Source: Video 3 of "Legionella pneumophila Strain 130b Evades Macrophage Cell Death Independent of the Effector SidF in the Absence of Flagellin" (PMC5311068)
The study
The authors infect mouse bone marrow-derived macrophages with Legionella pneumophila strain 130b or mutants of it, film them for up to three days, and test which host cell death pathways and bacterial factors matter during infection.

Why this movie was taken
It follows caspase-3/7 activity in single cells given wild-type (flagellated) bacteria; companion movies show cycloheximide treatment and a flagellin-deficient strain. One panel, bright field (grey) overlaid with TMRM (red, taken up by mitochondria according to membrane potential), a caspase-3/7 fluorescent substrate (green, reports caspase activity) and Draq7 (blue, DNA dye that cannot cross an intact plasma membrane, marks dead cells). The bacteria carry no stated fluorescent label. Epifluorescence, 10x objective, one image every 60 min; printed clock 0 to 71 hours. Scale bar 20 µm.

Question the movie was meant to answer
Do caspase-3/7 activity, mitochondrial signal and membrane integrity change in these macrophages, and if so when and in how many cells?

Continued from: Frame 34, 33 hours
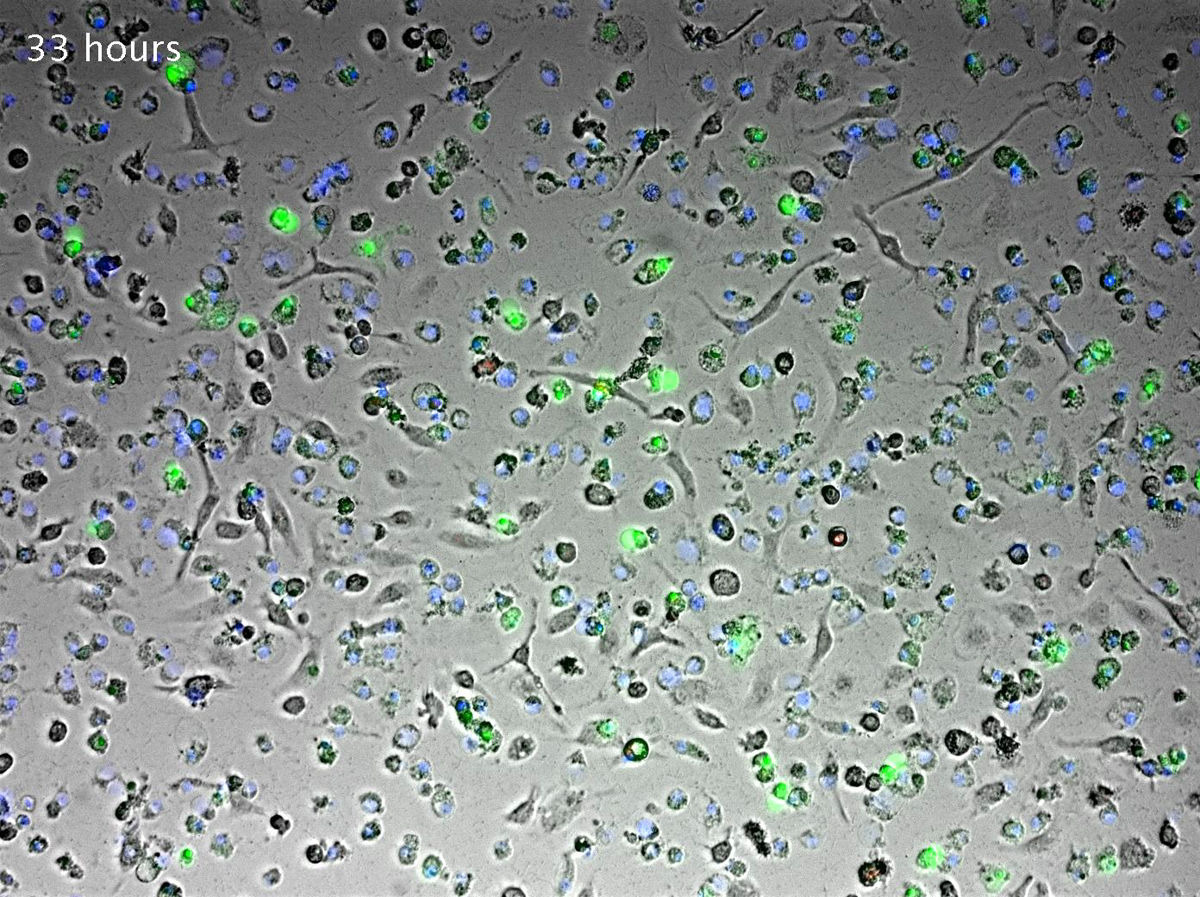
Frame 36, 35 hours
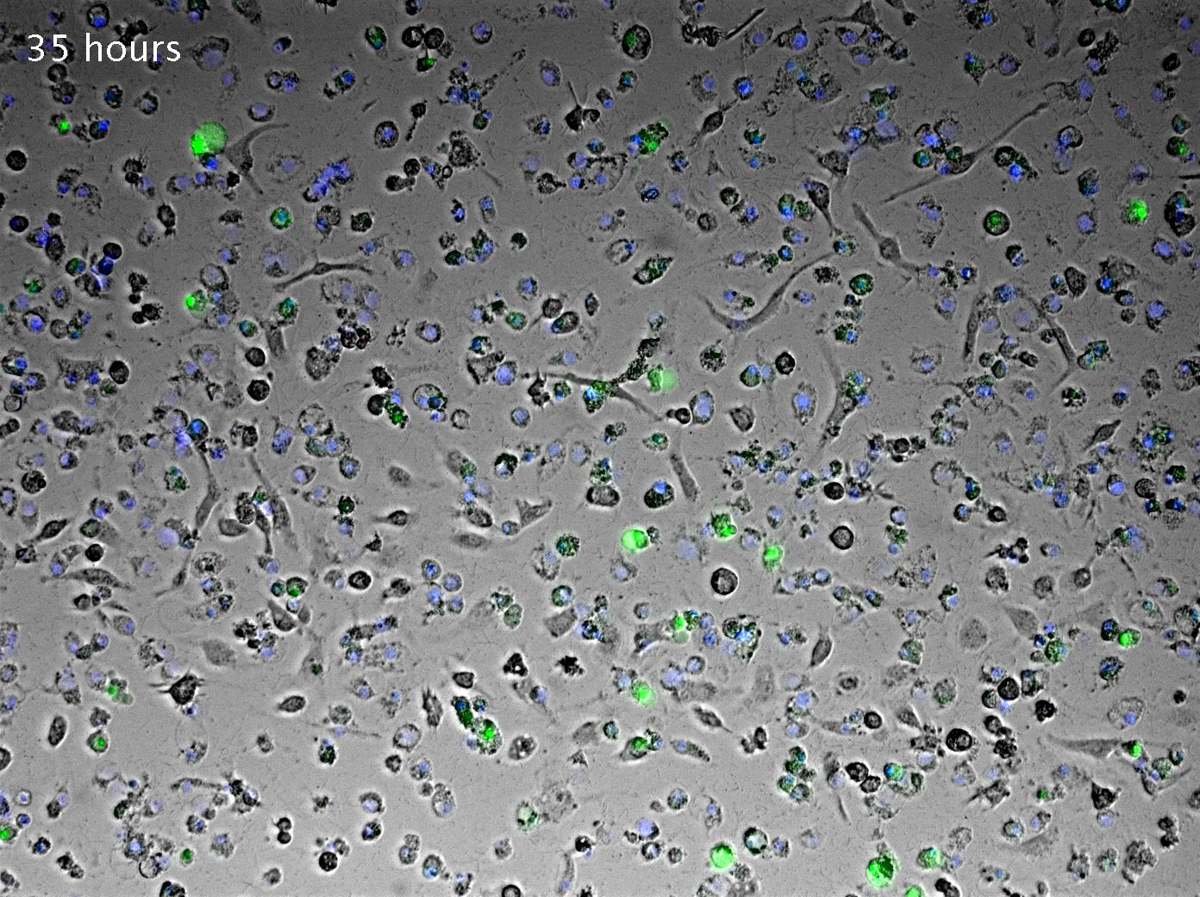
Single macrophages keep entering apoptosis, and some now go from blebbing to membrane failure in about two hours. Near the lower edge, a dark, blebbed cell at 33 hours is strongly caspase-3/7-positive at 34, and at about the same spot at 35 a cell with weaker caspase signal holds Draq7. Another blebbed cell nearby carries TMRM at 33 hours and is strongly caspase-positive at 34 and 35, again fitting caspase activation in cells that had recently kept mitochondrial potential.

Clearly caspase-positive cells fall from about 40 to roughly 20 to 25. Some of this is real turnover, because two bright cells dim as Draq7 enters, but background signal also drops, so the wave need not be ending. The round TMRM-positive cell loses its visible TMRM yet shows no caspase signal or Draq7, so it cannot be called dying.

At the upper left, a spread macrophage shifts position and a caspase-positive neighbour moves with it. It is probably holding a dying cell, although engulfment is not shown.

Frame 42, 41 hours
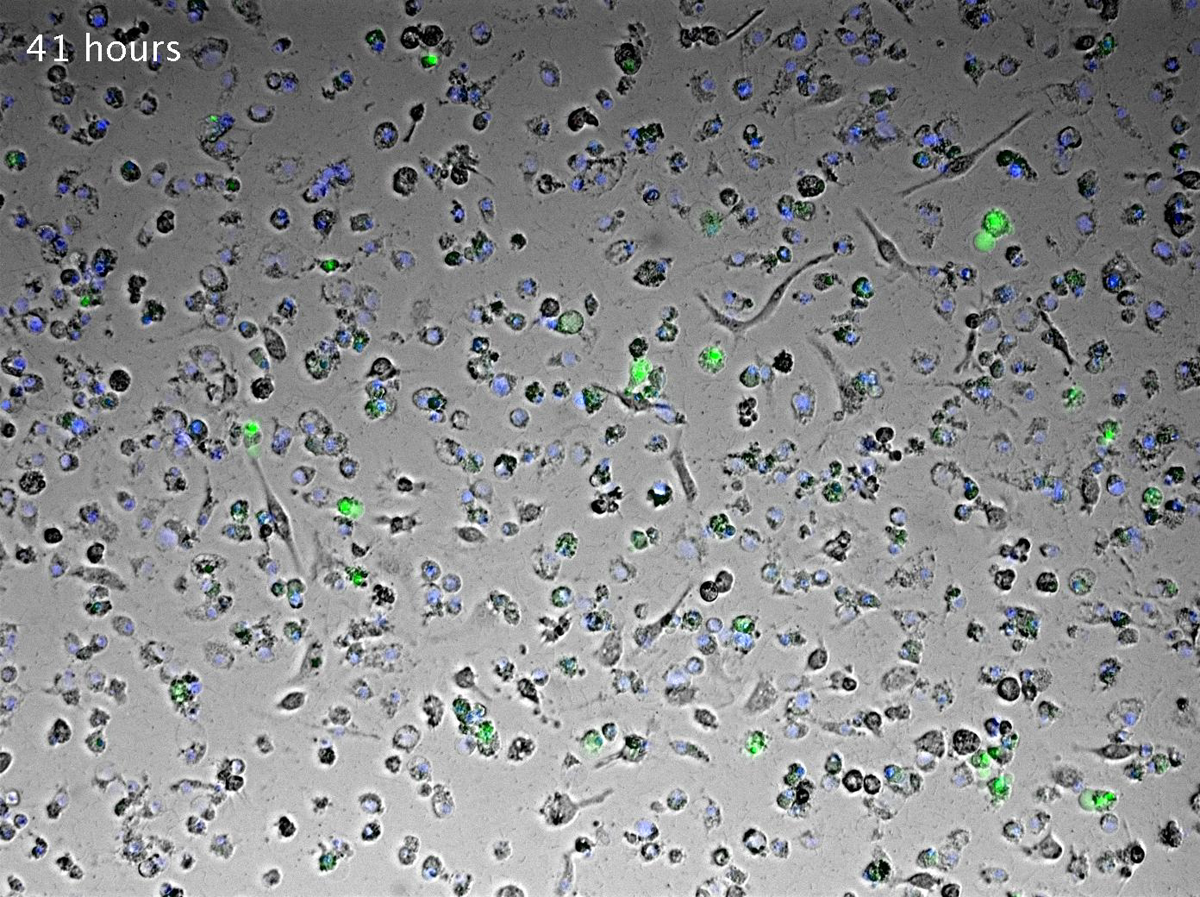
Macrophages keep entering apoptosis asynchronously, with about 20 clearly caspase-3/7-positive at 41 hours, but they tolerate active caspases for very different times. Near the lower centre, one bright at 35 hours balloons by 36 and is Draq7-positive with little caspase signal by 37, as expected when an apoptotic membrane finally fails. Another at the upper right stays caspase-positive from 35 to 41 hours, ending with a swollen bleb but no clear Draq7, so membrane resistance can far exceed the one to three hours of the first cells followed. One compact cell shows TMRM at 36 hours and caspase signal at 37 and 38, again placing caspase activation after a polarised state.

Not every rounded cell is dying. A large one holds its shape until 38 hours, is two-lobed at 39, and forms two similar round bodies by 40 without caspase signal or Draq7. This could be division or one cell constricting into two lobes: hours of rounding is long for mitosis and no chromosomes are visible.

Fewer spread macrophages remain, so the surviving layer is thinning.

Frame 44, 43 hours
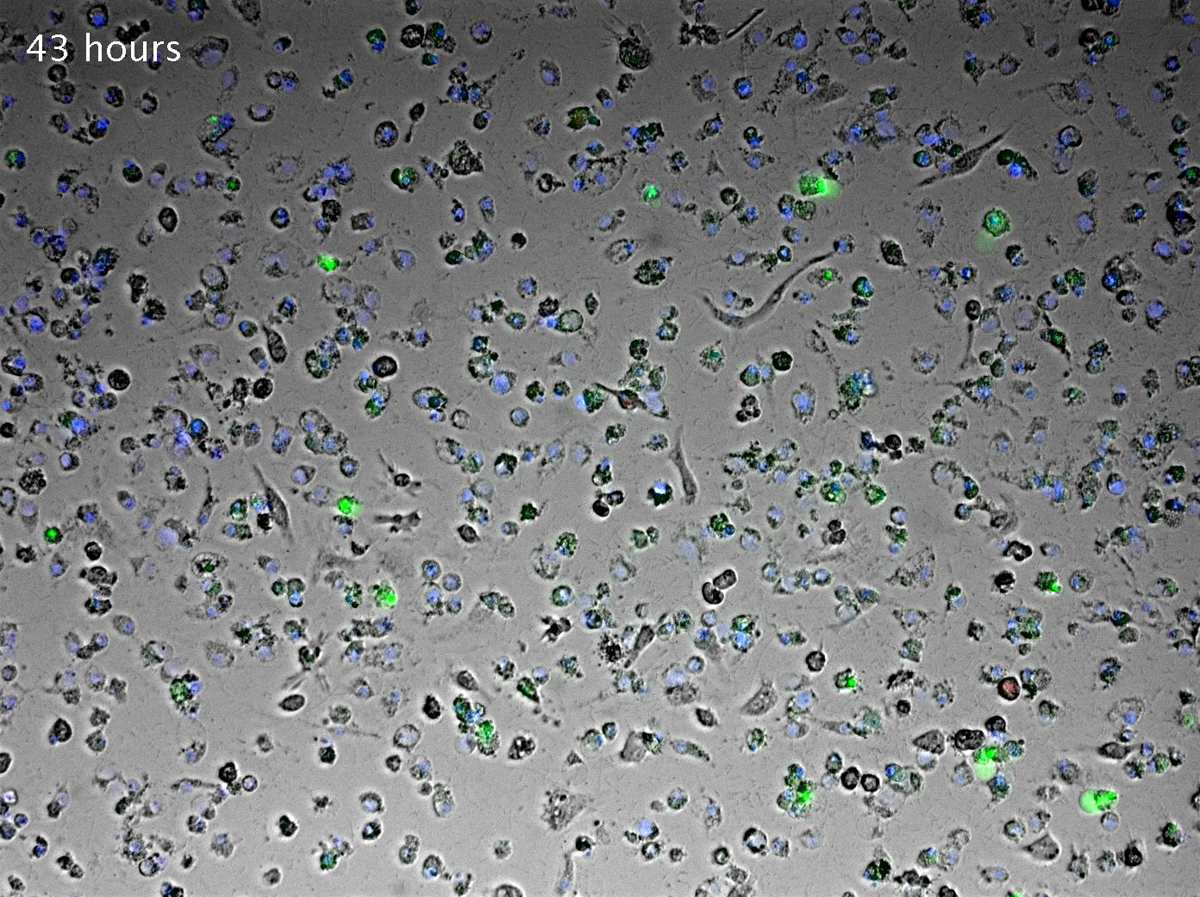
Single macrophages continue into apoptosis, and the slow case from the last note has now finished. The upper-right cell, caspase-3/7-positive since 35 hours, keeps its signal and swollen bleb at 42, then dims as Draq7 appears inside it at 43. Its membrane thus resisted active caspases for about seven hours or more, far longer than in most cells followed so far.

New entries begin with blebbing. In the lower right, a compact macrophage blebs at 42 hours and is caspase-positive by 43. Near the top, a dark cell carries faint TMRM at 42 and both TMRM and caspase signal at 43, again placing caspase activation before full depolarisation.

A spindle-shaped macrophage at the upper right retracts and blebs within an hour and stays compact without caspase signal or Draq7, perhaps an early step toward death. One round cell gains TMRM by 43 with neither death marker, so its fate is open. Clearly caspase-positive cells number roughly 15, only slightly fewer than at 41 hours, so this snapshot does not show whether the supply of cells is running out.

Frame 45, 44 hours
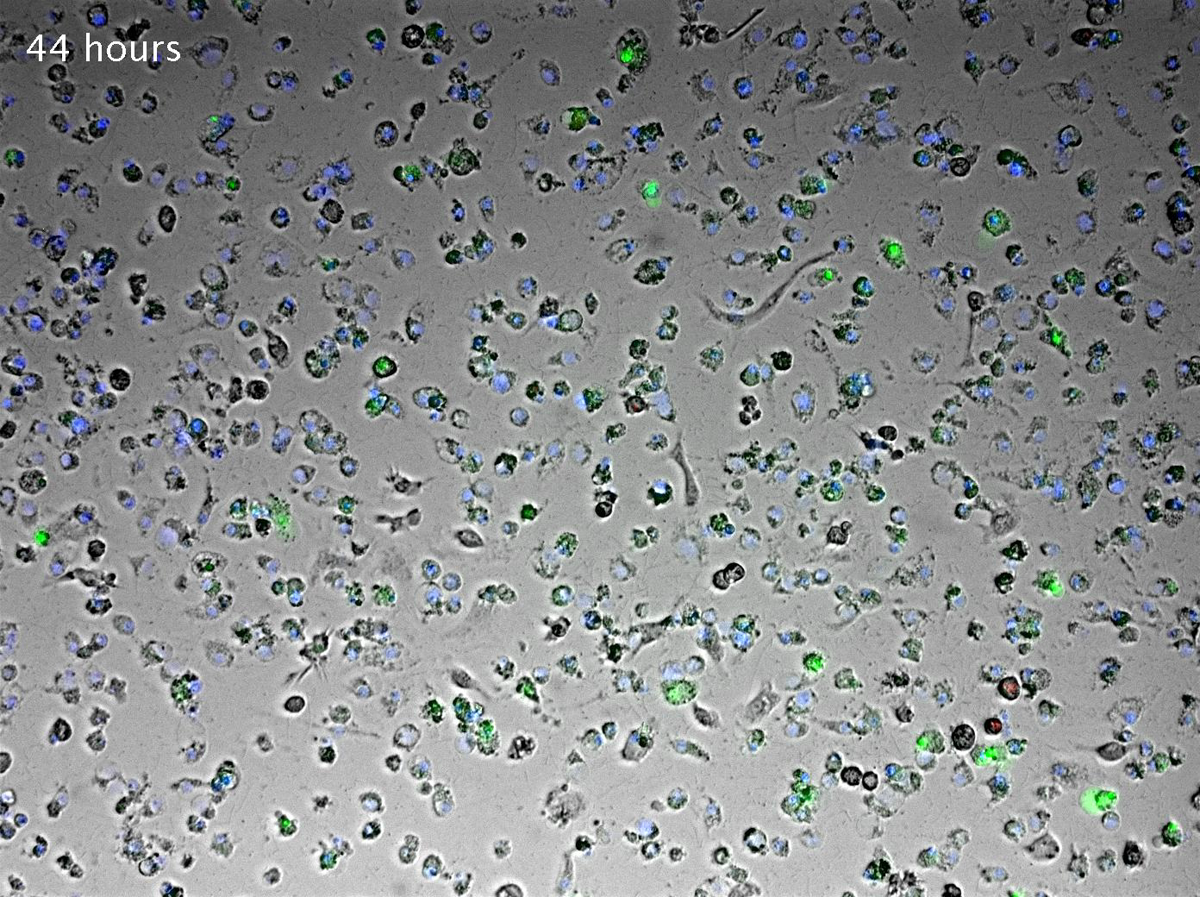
Macrophages are turning over quickly within the apoptotic pool. At least eight cells with little or no caspase-3/7 signal at 43 hours are clearly positive at 44, including dark granular cells near the top edge. Another is the macrophage just beyond the end of the long spindle-shaped cell, which was itself a spindle until 41 hours, had retracted and blebbed by 42 and stayed compact at 43. Its retraction thus precedes detectable caspase activity by about two hours. In the same hour at least four bright cells dim to remnants with Draq7, so their membranes have failed. Entries slightly exceed exits, and the total rises to about 20.

Spread cells are also entering. A spindle-shaped macrophage at the left gives way within the hour to a granular, caspase-positive body at about the same place, probably the same cell. Another, at the upper right, retracts into a round cell with neither death marker. In other cells caspases cleave cytoskeletal and adhesion proteins, but retraction before detectable caspase activity suggests a different cause or a low early signal.

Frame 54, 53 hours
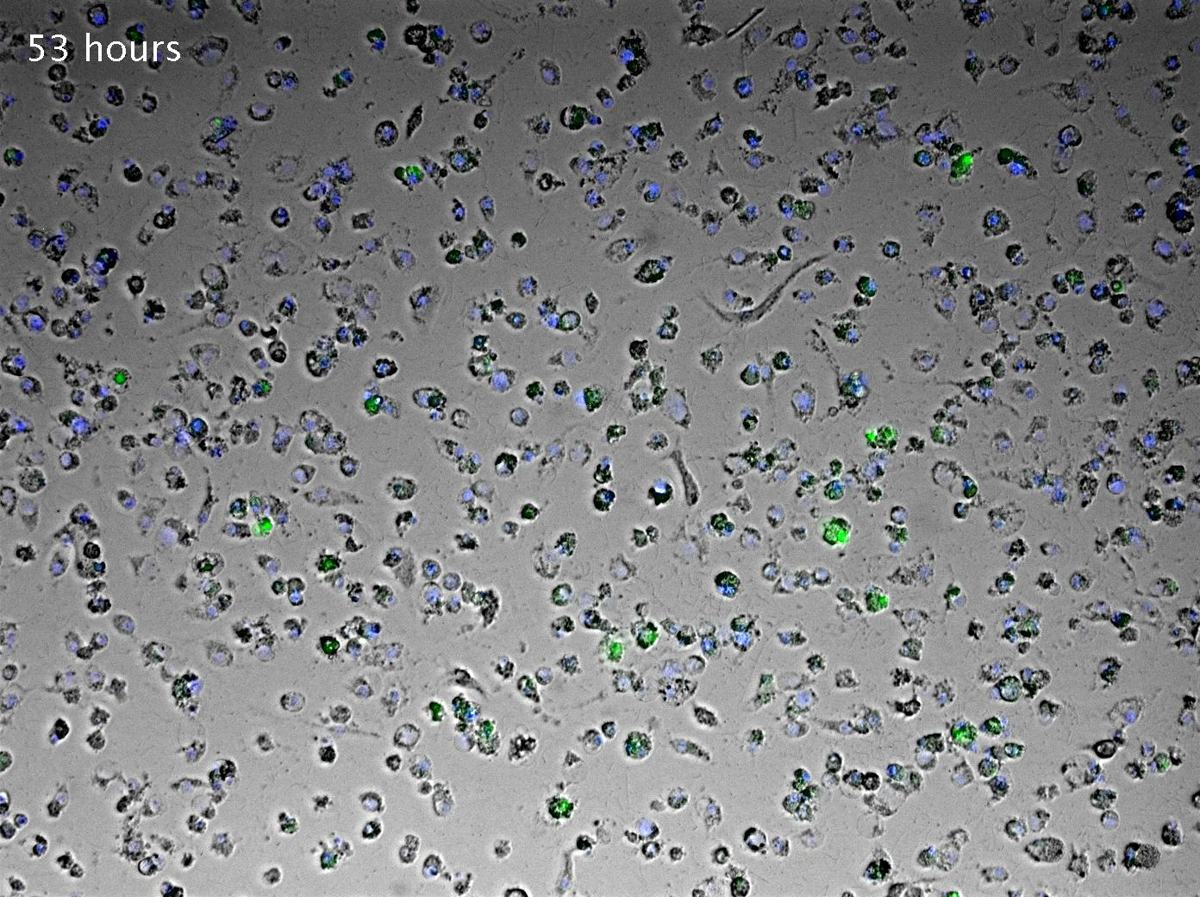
Macrophages still enter apoptosis one at a time, but the surviving layer supplying them is thinning: clearly caspase-3/7-positive cells fall from about 20 to roughly 12. At 53 hours only a few cells look well spread, and TMRM is almost undetectable.

Individual macrophages show the approach to death. One, right of centre, keeps extending processes until 50 hours, is round and dark at 51 and 52, and is strongly caspase-positive at 53, so it gives up its spread shape before caspase activity is detectable. A neighbour above it carries TMRM at 48 hours, blebs by 50 and turns caspase-positive over 52 to 53. Another, lower down, rounds by 47, shows TMRM at 47 and 48, and is caspase-positive by 50.

The two-lobed body near the centre, which had looked like two cells, is one round cell by 45, caspase-positive at 46 and 47, and clearly Draq7-positive by 48. Its two lobes were therefore probably not a completed division, and its membrane failed within about two hours of detectable caspase activity. Two spindle-shaped macrophages near the middle still show neither death marker.

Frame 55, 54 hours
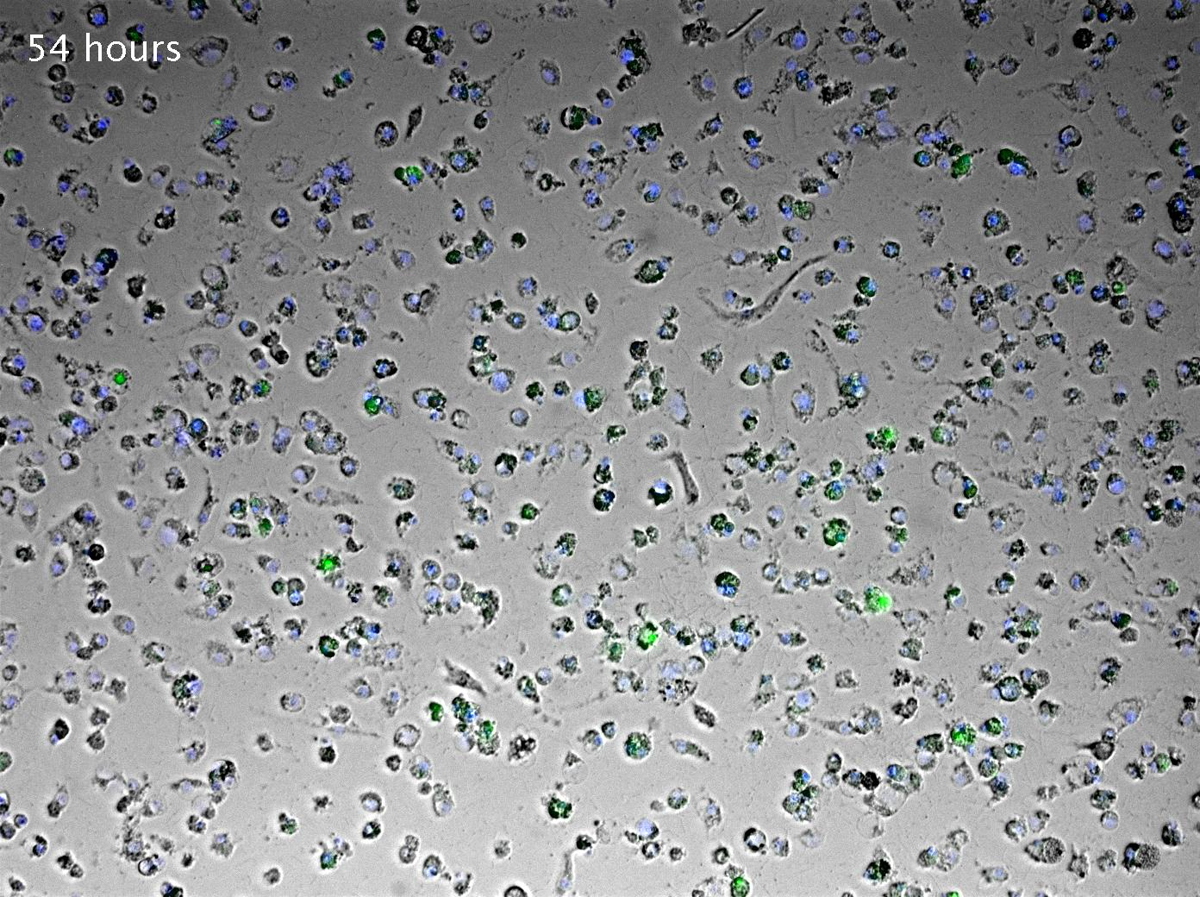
Apoptotic macrophages are now losing membrane integrity faster than new ones enter: at least four that were bright with caspase-3/7 signal at 53 hours dim by 54, while only about two light up, leaving roughly 8 to 10 clearly positive. The cell right of centre that had rounded by 52 hours shows a pale, caspase-stained bulge at 53. By 54 the bulge is gone, the signal has fallen and some Draq7 appears inside, so its membrane probably failed within about two hours of detectable caspase activity. The loss of signal fits reporter escaping through the broken membrane. Its upper neighbour dims less, with only a hint of Draq7.

Entry continues elsewhere. A dark, compact macrophage left of centre goes from weak to strong caspase signal within the hour.

A few survivors remain active: the two middle spindle-shaped macrophages still lack both death markers, and a compact cell below centre stretches into a spindle, so a compact shape can be reversible.

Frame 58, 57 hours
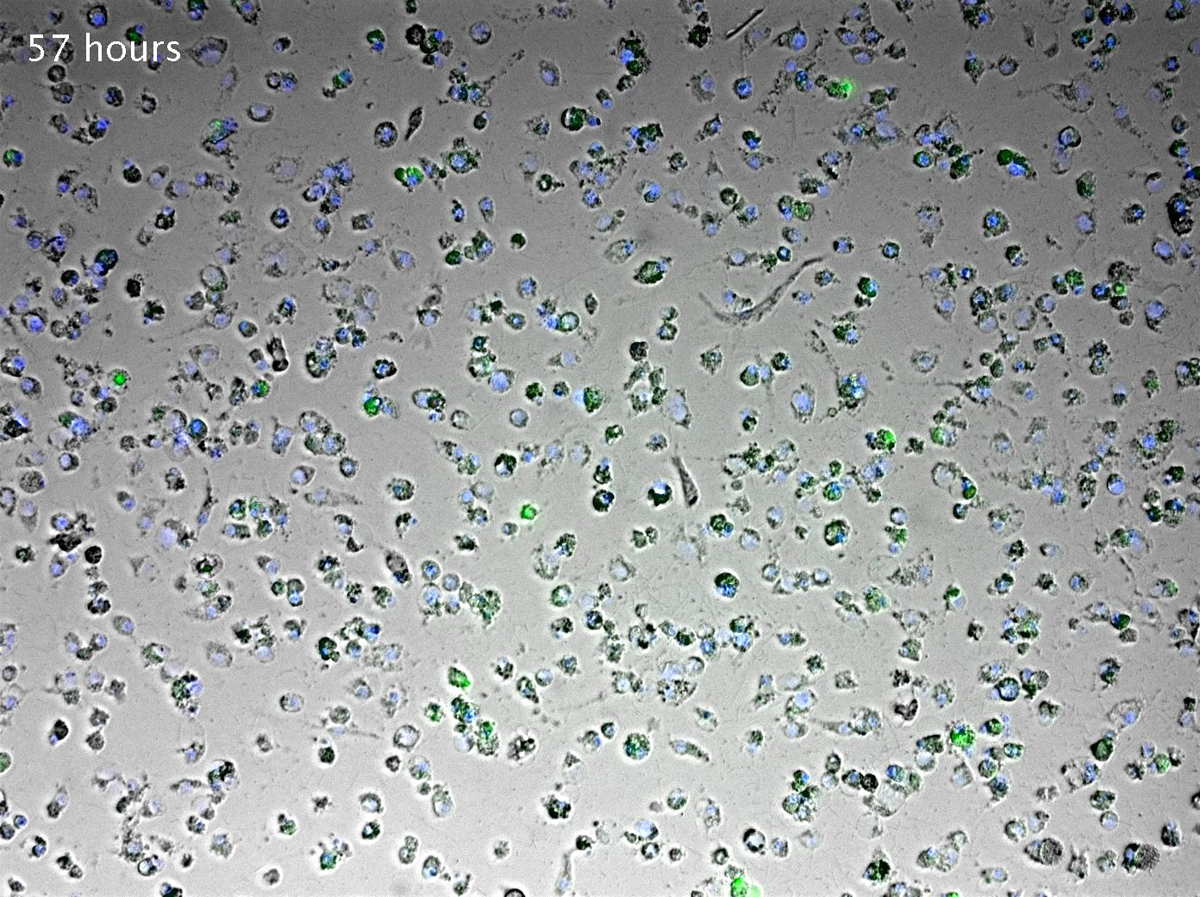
The last active macrophages are now being drawn into apoptosis, and some pass through it very fast. Two spindle-shaped cells below centre show this. One, which had stretched from a compact shape into a spindle at 54 hours, is a dark, compact body again by 55 and clearly caspase-3/7-positive by 57, so its recovery lasted about an hour and rounding again precedes strong caspase signal. The other shows neither death marker at 55, a diffuse caspase signal at 56, and by 57 only a small remnant with Draq7. Its membrane probably failed within about an hour of detectable caspase activity.

A few other cells bright at 54 hours fade to remnants while others, including one near the top edge, switch on, but most bodies bright at 57 were already bright or weakly positive at 54. The 8 to 10 clearly positive bodies therefore include persisting ones, not only new entries. A compact macrophage just left of centre stays strongly positive from 55 to 57, so membrane resistance still varies. The two middle spindle-shaped survivors remain free of both markers.

